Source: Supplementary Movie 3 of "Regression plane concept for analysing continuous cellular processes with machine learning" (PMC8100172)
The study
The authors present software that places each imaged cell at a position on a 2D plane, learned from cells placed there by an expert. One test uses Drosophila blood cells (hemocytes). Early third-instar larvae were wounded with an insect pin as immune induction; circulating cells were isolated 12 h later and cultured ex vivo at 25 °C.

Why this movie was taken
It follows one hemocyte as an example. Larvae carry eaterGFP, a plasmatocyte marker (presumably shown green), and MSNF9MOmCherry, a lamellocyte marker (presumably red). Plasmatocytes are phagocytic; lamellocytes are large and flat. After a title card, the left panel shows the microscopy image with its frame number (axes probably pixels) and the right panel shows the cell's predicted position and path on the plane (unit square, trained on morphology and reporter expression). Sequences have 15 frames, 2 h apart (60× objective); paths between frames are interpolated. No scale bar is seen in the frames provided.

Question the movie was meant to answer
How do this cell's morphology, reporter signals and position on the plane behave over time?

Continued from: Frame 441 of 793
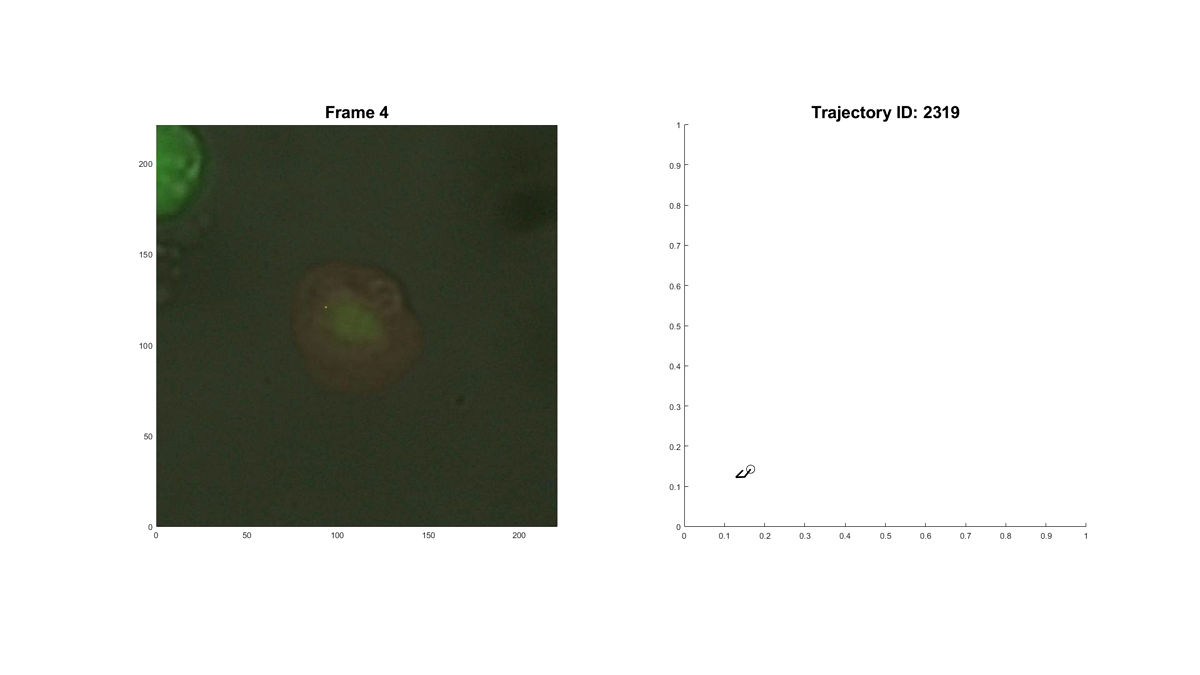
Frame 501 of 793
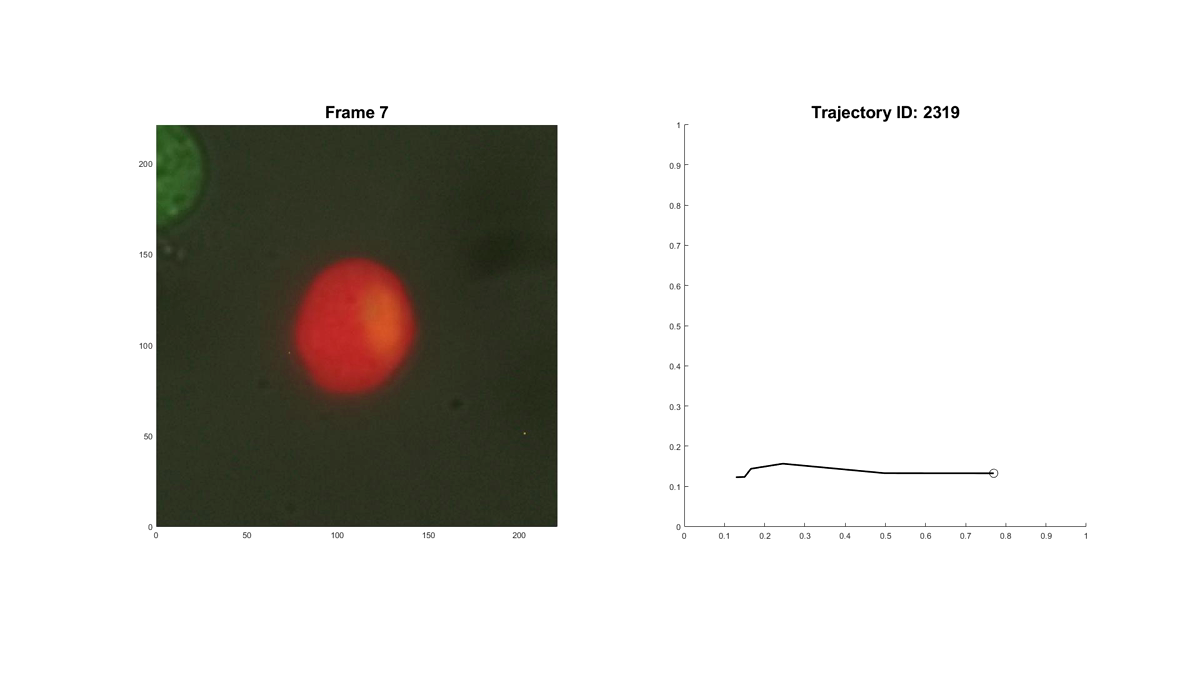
The hemocyte is now strongly expressing its lamellocyte reporter. mCherry rises in every image from Frame 4 to Frame 7, about 6 to 12 h into culture, to roughly eight times its Frame 4 level, and fills the cell. A rise this sustained needs new protein made faster than it is lost, so the misshapen enhancer is probably still active or has left abundant mRNA. Signals begun in the larva, or culture stress, could be driving it. Other work proposes that this enhancer sits in a JNK feedback loop that could maintain itself [PMC2713827].

The eaterGFP-positive nucleus now lies against one side. Its GFP dips slightly while the cell is broadest, then stands at least as far above the cytoplasm as in Frame 1, so there is no sign of GFP loss. A plasmatocyte becoming type II would be expected to keep it [PMC4945071].

The cell elongates at Frame 5 and is broadest around Frame 6, with a faint rim while its neighbour stays sharp, so early spreading is supported, but it forms no wide, flat sheet. The predicted position jumps from 0.16 to about 0.77 horizontally while staying low, so that axis apparently follows mainly the reporter switch. The neighbour blebs transiently but shows no mCherry, so the switch is not field-wide.

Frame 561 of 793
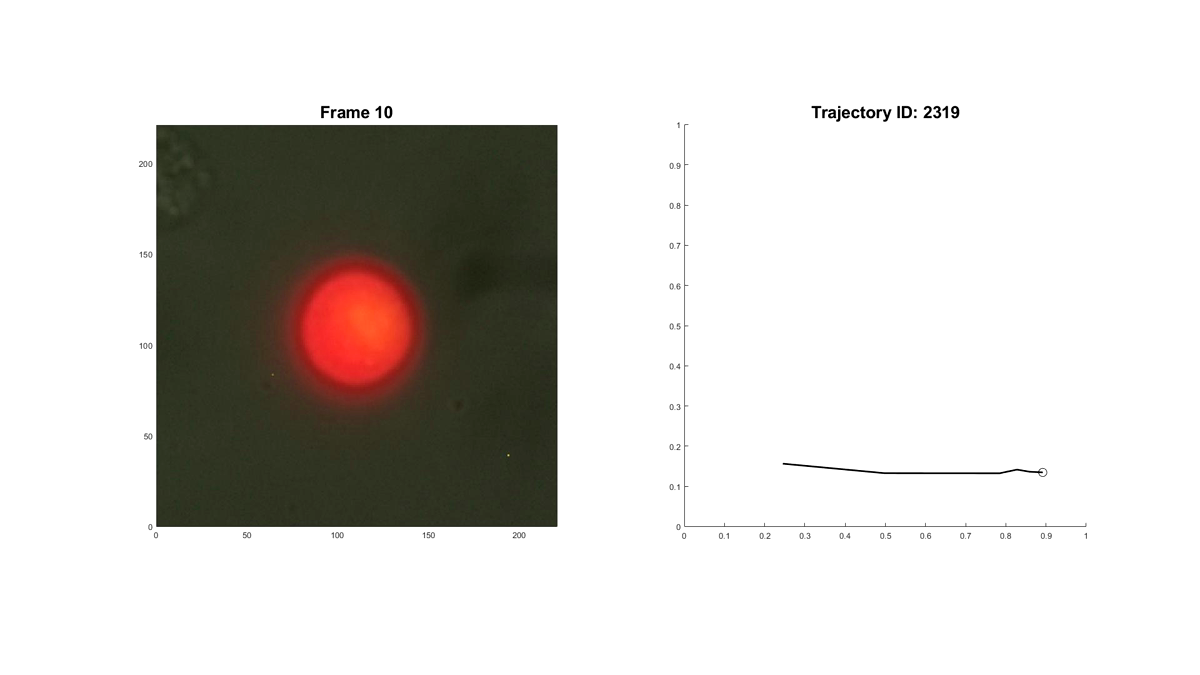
The hemocyte keeps accumulating its lamellocyte reporter but draws in and rounds up after its modest spreading. From Frame 7 to Frame 10, about 12 to 18 h into culture, mCherry brightens while the outline becomes nearly circular and about an eighth narrower, and the sharp dark rim of a taller cell returns. Continued synthesis probably contributes, but a taller cell also puts more reporter in the light path, so this rise is weaker evidence of enhancer activity than the earlier one. By Frame 10 about half of the cell's display is saturated, so the apparent slowing is uncertain. The eaterGFP-positive nucleus shifts around the cell and loses its sharp edge, fitting rotation of a loosely attached cell or movement of the nucleus. It remains clearly brighter than the cytoplasm, so the plasmatocyte reporter is retained. The predicted position slows, moving from 0.77 to 0.89 horizontally and staying low, so the second axis may reflect the missing broad spreading.

The neighbour loses almost all GFP between Frames 7 and 8, leaving a granular remnant. That is too abrupt for promoter shutdown and probably means membrane rupture. Its earlier blebbing may have signalled decline, making it a poor control for cell-specific conversion.

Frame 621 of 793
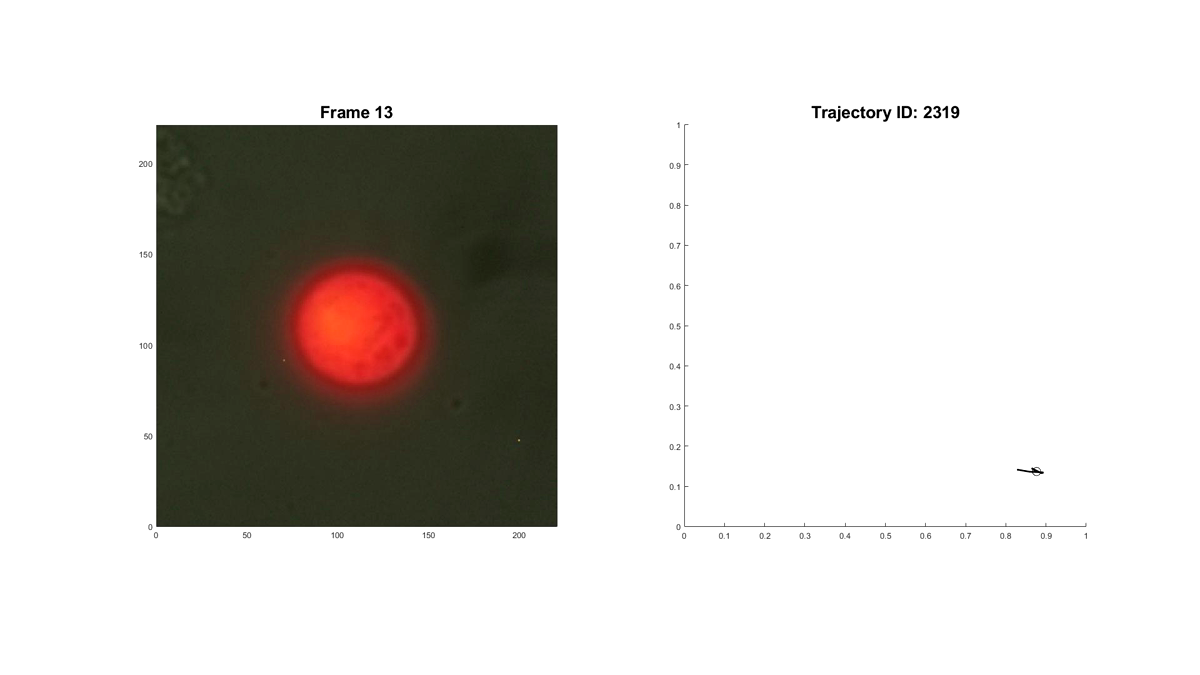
The hemocyte settles as a compact, mCherry-rich cell that keeps its eaterGFP-positive nucleus, the reporter combination expected of the type II lamellocyte named on the opening card. From Frame 10 to Frame 13, about 18 to 24 h into culture, mCherry stays very bright without a clear further rise, so synthesis may now balance loss, although a partly saturated display could hide more. The nucleus moves to the opposite side, supporting cell rotation or nuclear movement.

The cell becomes oval at Frame 12, then mostly rounds again and ends only slightly wider, so its cortex still deforms but does not make a broad, flat sheet. Type II cells described on wasp eggs do spread [PMC4945071], so culture without a target may be part of the difference. Small unlabelled bodies beside it appear only in Frame 12. By Frame 13, mCherry-poor compartments are evident opposite the nucleus. They are probably vacuoles that re-formed or came back into view, and the bodies' disappearance alone does not show engulfment.

The predicted position hovers near 0.86 to 0.89 horizontally and 0.14 vertically, matching this stable state.

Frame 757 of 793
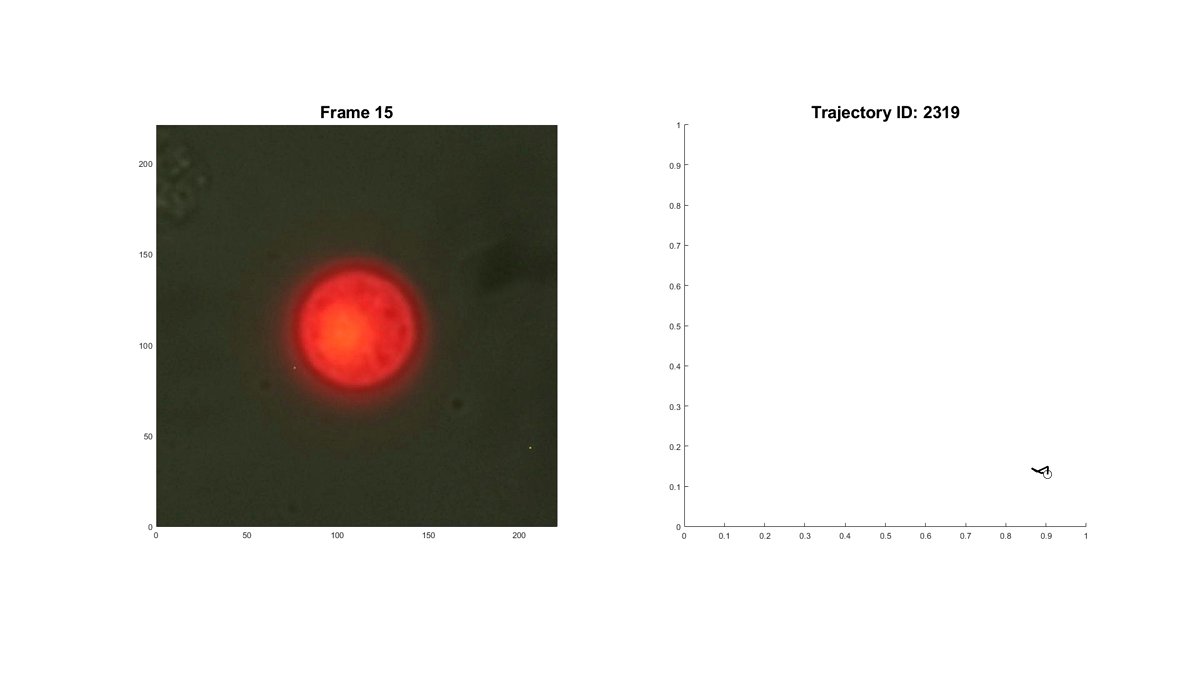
The hemocyte ends the series as a compact double-positive cell, matching the authors' type II label by its reporters but without a broad, flat lamellocyte shape. From Frame 13 to Frame 15, about 24 to 28 h into culture, mCherry stays bright with no clear trend, and the cell rounds slightly instead of flattening. Frame 15 is then held, so that stillness adds no culture time.

Inside, the eaterGFP-positive nucleus becomes better defined, and mCherry-poor compartments appear around more of the periphery, fitting continued organelle movement or cell rotation. Retained reporter suggests an intact membrane, unlike the neighbour, which remains a granular remnant. Nuclear GFP stands no lower above the cytoplasm than at the start, so plasmatocyte protein was retained through the switch. That does not prove continued eater transcription, because GFP can last a day or more [PMC4945071].

The predicted position ends near 0.90, 0.13, a large sideways shift from the start with almost no rise, again tracking reporter more than spreading. Compactness may be normal for this type in culture, or broad flattening may need more time, firmer adhesion or larval signals; this single cell cannot distinguish these.

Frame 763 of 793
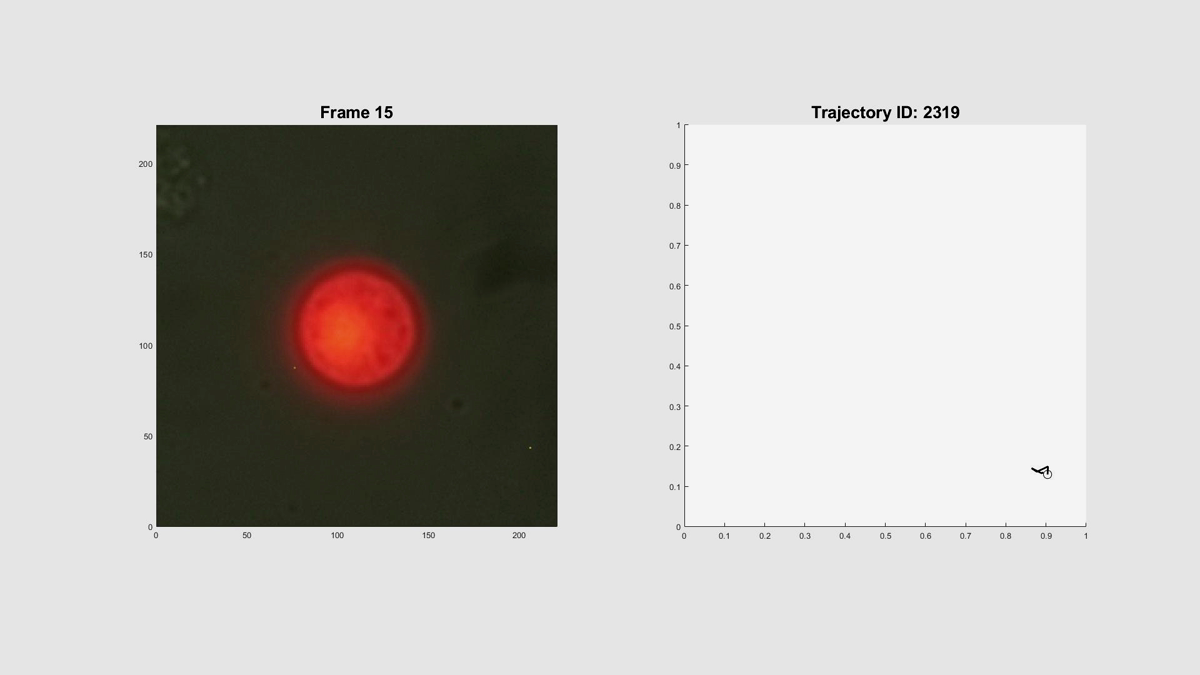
The hemocyte has not changed: this is still Frame 15, and the movie is beginning to fade out. The cell's mCherry and eaterGFP signals dim together with the empty background and even the blank plot, so the drop is not reporter loss or membrane leakage. Its round outline, GFP-positive nucleus and mCherry-poor compartments stay exactly where they were, as does its predicted position near 0.90, 0.13.

The last real observation, about 28 h into culture, therefore remains a compact cell that has gained strong lamellocyte reporter while keeping its nuclear plasmatocyte reporter. Because the series ends there, it cannot show whether this type II-like cell would later flatten, hold its mixed state or decline.

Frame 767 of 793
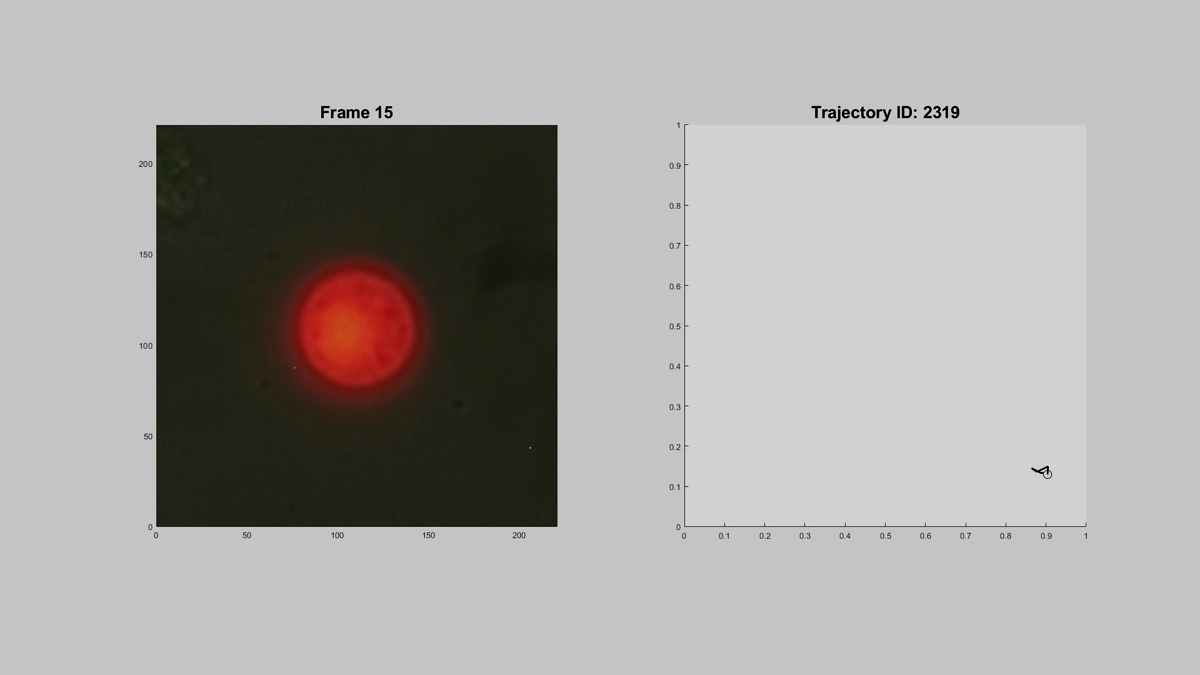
The hemocyte has not changed: the movie is still fading out on Frame 15, so no culture time has passed and the further dimming of both reporters says nothing about their expression or stability. The GFP-rich patch, the mCherry-poor compartments and the round margin keep the same arrangement, and the predicted position stays near 0.90, 0.13.

The cell's final state therefore still rests on the image at about 28 h: a compact cell with strong mCherry and some eaterGFP. Whether its plasmatocyte program is truly off would need a measure of current eater transcription, such as nascent RNA or a short-lived reporter, because stable GFP can outlast its promoter. Likewise, mCherry shows that the misshapen enhancer has been active, not that the cell has become a working lamellocyte able to flatten and encapsulate.

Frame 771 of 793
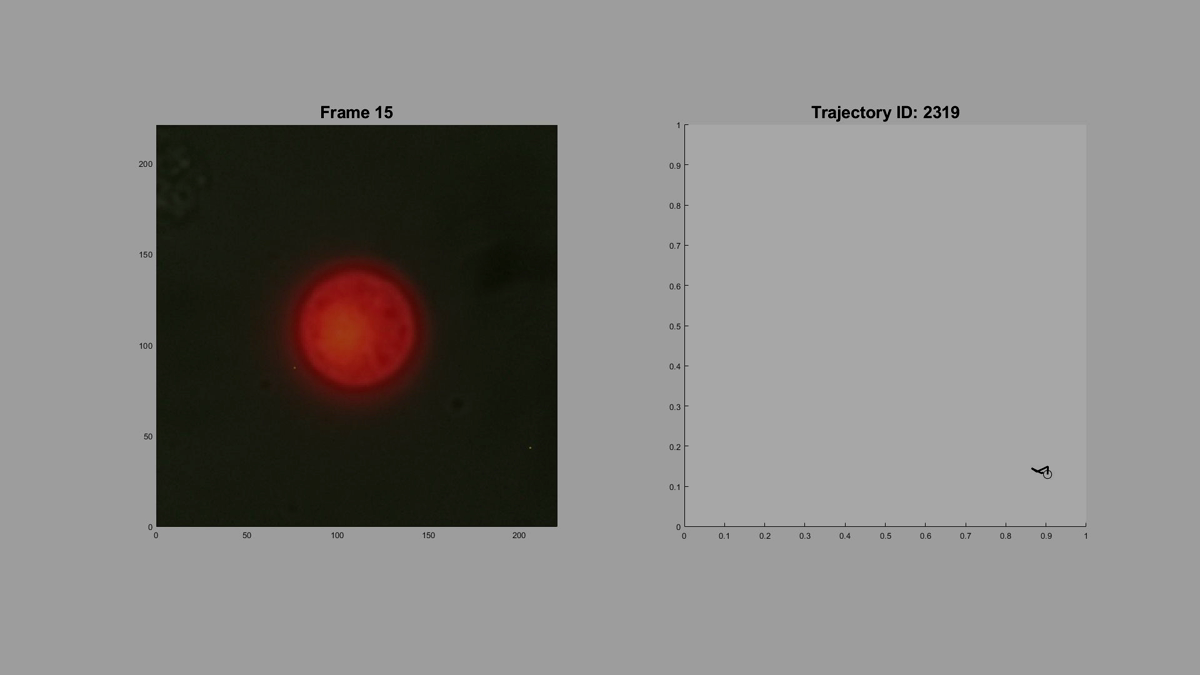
The hemocyte has not changed: the movie is still fading out on Frame 15, and cell, background and blank plot darken together, so no culture time passes and neither reporter is being lost. The GFP-positive nucleus, mCherry-poor compartments and predicted position near 0.90, 0.13 stay in place.

The held image does bear on where the mCherry came from. A phagocyte could in principle acquire it by engulfing debris from a lamellocyte, but swallowed protein should sit in discrete phagosomes. In wasp-infected larvae, activated plasmatocytes carry mCherry as separate cytoplasmic foci, possibly from engulfed lamellocyte material, whereas type II lamellocytes have it throughout the cytoplasm [PMC4945071]. Here mCherry fills the cell body and is weaker in the rounded compartments, which fits reporter made by the cell itself and supports real misshapen-enhancer activity.

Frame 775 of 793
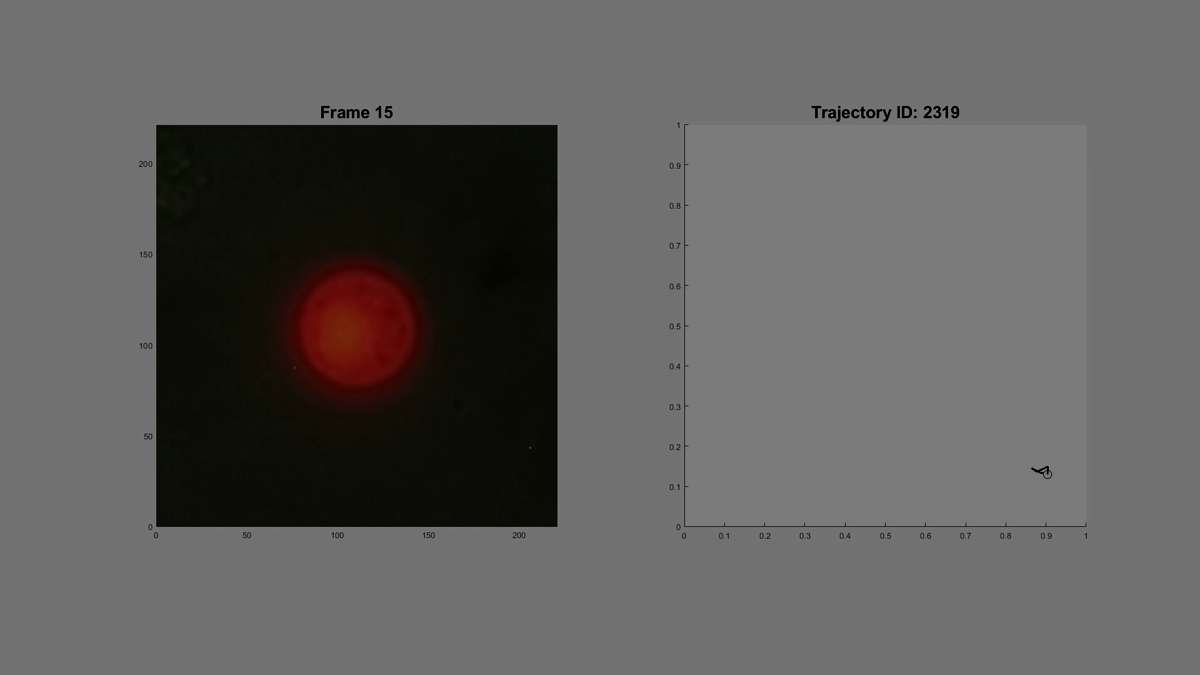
The hemocyte has not changed: the movie is still fading out on Frame 15, with cell, background and blank plot darkening together, so neither reporter is being lost. The GFP-positive nucleus, mCherry-poor compartments and predicted position near 0.90, 0.13 are all unchanged.

Looking back over the series, this cell shows a single GFP-marked nucleus in every image, no division was noted as it gained mCherry, and it ends as one compact cell. The reporter switch therefore probably happened within one existing eaterGFP-positive cell, as expected for direct plasmatocyte conversion, rather than through a division during imaging that made a new lamellocyte. Without division to dilute it, stable GFP would also linger, which could help explain the persistent nuclear signal. Images 2 h apart could miss a division if a daughter drifted away, so this remains an inference.

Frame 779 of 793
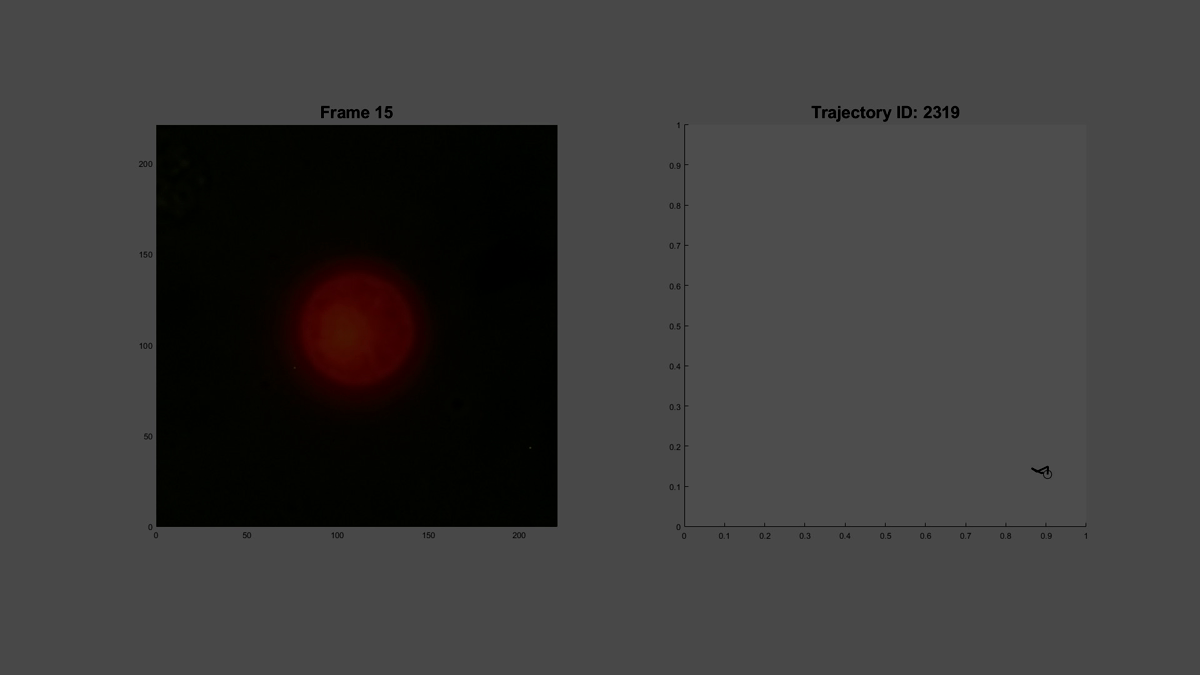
The hemocyte has not changed: Frame 15 is still fading out, and cell, background and blank plot darken together. The mCherry-poor compartments and the neighbour's remnant are sinking below visibility only because of the fade, so neither vacuole closure nor further breakdown is implied. The predicted position stays near 0.90, 0.13.

The absence of a noted division in culture says nothing about the cell's earlier lineage, but its reporters do favour a plasmatocyte origin. In wasp-infected larvae, other work describes lamelloblasts, dividing precursors with about tenfold less eaterGFP and fewer granules than plasmatocytes, which lose GFP as they mature into type I lamellocytes, alongside plasmatocytes that convert to type II while keeping it [PMC4945071]. This cell began vacuolated and less than twofold dimmer than its neighbour, and its nucleus was still GFP-positive at about 28 h. That fits the type II route named on the opening card. The neighbour is only one uncalibrated reference and GFP is long-lived, so proof would need lineage tracing, or calibrated GFP compared across many cells.

